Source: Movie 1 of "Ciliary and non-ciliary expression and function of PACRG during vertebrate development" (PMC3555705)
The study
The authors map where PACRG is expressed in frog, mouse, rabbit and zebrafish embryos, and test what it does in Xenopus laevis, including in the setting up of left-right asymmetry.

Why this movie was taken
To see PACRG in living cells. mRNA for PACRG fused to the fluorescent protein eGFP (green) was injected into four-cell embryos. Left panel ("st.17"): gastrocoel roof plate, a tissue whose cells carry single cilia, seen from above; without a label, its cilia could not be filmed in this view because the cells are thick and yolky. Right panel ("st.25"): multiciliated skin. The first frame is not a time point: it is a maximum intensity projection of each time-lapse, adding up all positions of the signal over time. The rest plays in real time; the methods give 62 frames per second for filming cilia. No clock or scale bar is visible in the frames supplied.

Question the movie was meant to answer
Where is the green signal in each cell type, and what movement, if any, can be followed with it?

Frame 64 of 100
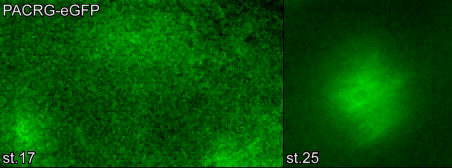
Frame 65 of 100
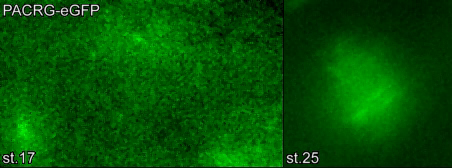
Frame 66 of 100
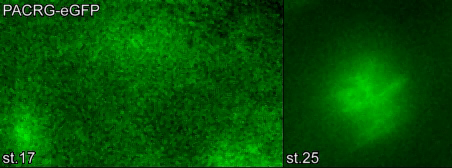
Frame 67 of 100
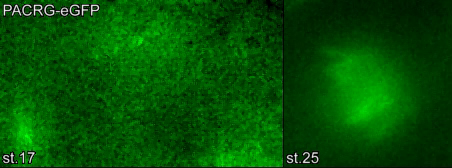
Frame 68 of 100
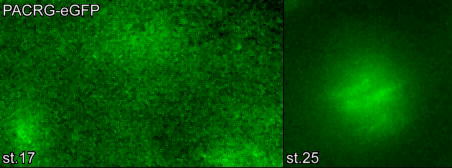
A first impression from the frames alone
The two opposite edges of the tuft brighten together while the middle is out of step with both. Frames: in odd frames such as 65, 67, 69, 71 the faint reach past one flank and the oblique band at the opposite edge appear together and the middle is diffuse. In even frames such as 66, 68, 70, 72 the middle is bright and the flank reach is weak or absent. A tuft swinging as a whole would brighten one flank and dim the other. Inference: a short metachronal wave within one cell, with phase varying by about half a cycle from middle to edge, would give this pattern. So would one group seen as swung-out tips on one side while bases or rows on the other side become visible. The notes list these readings without testing them.

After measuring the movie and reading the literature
Bands of cilia on one cell beat alternately
On the one frog skin cell filmed, bands of beating cilia light up alternately rather than together for part of the film, but with about two pictures per beat the film cannot tell a travelling wave from separate bundles that are loosely in step.

Three tests come first because they limit everything else. The film has about two pictures per beat, so wave direction cannot be recovered. The stroke axis is unproven: the opposition between the two ends of a stripe passes in only 1 of 5 stripes. And there is one cell in one movie; the paper's other two movies show no skin cilia.

A multiciliated skin cell carries many cilia, which are known to beat slightly out of step. The first reader saw one flank and an oblique band brighten together while the middle was out of step. That is really there. The tuft flickers at 0.488 cycles per frame, about 30 beats per second at the stated 62 frames per second. Background, the other panel and the other movies lack this rhythm. In frames 57-71 flank and band correlate at +0.94 and each opposes the middle at -0.90 and -0.95. The pattern recurs with parity reversed in frames 20-36.

It is not constant. The flank-middle-band pattern is significant in 2 of 7 windows, and three or more alternating stripes of any kind in 4 of 7. The flank and the band fall out of agreement after frame 71, reaching -0.64. Only the opposition of flank and middle lasts, in 12 of 12 overlapping windows. The band is also not the true edge, since a further stripe lies beyond it.

Is it a wave? The tuft does not move as one body: simulated single groups put at least 0.75 of the signal in one mode, while the data have 0.56. From the middle towards the band, phase rises by about 0.2 cycle in both halves of the movie, as a graded wave would give. But flank and middle are parted by an abrupt half-cycle step over a node, the lowest stripe changes phase between halves, and simulated waves carry a larger second mode than the data. Bundles beating independently at slightly different rates reproduce the data equally well or better. The upper pair could even be one group at the two ends of its stroke.

I therefore conclude that groups of cilia on this cell were out of step (about 0.75), without choosing firmly between a graded wave (0.35) and loosely coupled bundles (0.40). The mechanism is untested, and the half-cycle value is partly made by the sampling.

The source paper mentions only a whip-like waveform and a projection, Figure 4F'. Metachronal beating in this tissue is already in print, and phase maps exist in zebrafish. The likely closest paper, on Xenopus cells, was not open. Filming at 300 frames per second with sparse labelling would decide it.

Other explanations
(1) One group seen at two places of its stroke, or tips on one side and bases on the other, as the main cause: 0.20. For: the flank-middle pair has a node and half-cycle step and stays opposed in 12 of 12 windows; 3 of 7 windows show only two stripes. Against: 4 of 7 windows show three or more stripes; simulated single or paired same-rate groups, even wandering, give first share 0.75-0.94, data 0.56. It remains open for the upper pair alone.
(2) Loosely coupled bundles with no travelling wave: 0.40, treated above; this film does not separate it from a graded wave.
(3) Whole tuft swinging or flickering as one: below 0.03. Simulated one-phase standing pattern 0.93-0.96 in one mode, data 0.56.
(4) Camera, display, codec or global focus change: below 0.02. Local depth and blur can still shape the stripes.

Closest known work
Nearest opened: PMC9018822 (passages): says Xenopus epidermal cilia beat metachronally, phase-shifted along the stroke and synchronous across it, dependent on subapical actin. Same tissue. Left as new: only a description of phase-shifted bands in one cell; the apparent stacking across the shafts is not established as across the stroke.
PMC9940908 (passages): FFT phase maps of local metachronal waves in zebrafish nose, with frequency patches and waves rotated from the stroke. Same method and kind; tissue scale, other animal.
PMC9680496 (review passages): metachronal waves, intracellular coupling by cytoskeleton, wave direction differing among organs.
PMC11535434 (passages): kymographs of single Xenopus skin multiciliated cells at 1500 frames in 5 s; no phase map in the passages read.
PMC7468155 (passages): beat timing differs between nearby airway ciliated cells.
PMC5996024 (passages): cites work in Xenopus larval epidermis on actin networks and synchronised beating.
Not open: PMC3187709 (Werner et al. 2011), probably the closest precedent, so priority could not be checked.

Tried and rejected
SVD colour phase map: time courses not in clean quadrature, not used as phase. Lag test for direction: uninformative at two samples per beat. My first use of mode shares as support for a wave was dropped after independent bundles reproduced them. The monotonic phase climb to the lower edge was cut to u=26-55 after the split-half test. The swing-along-shafts inference was dropped to untested. Four stripes as the general pattern: only 1 of 7 windows. Drift of bands in same-parity frames: different directions in different places, only about 1.2 slow cycles in the movie.

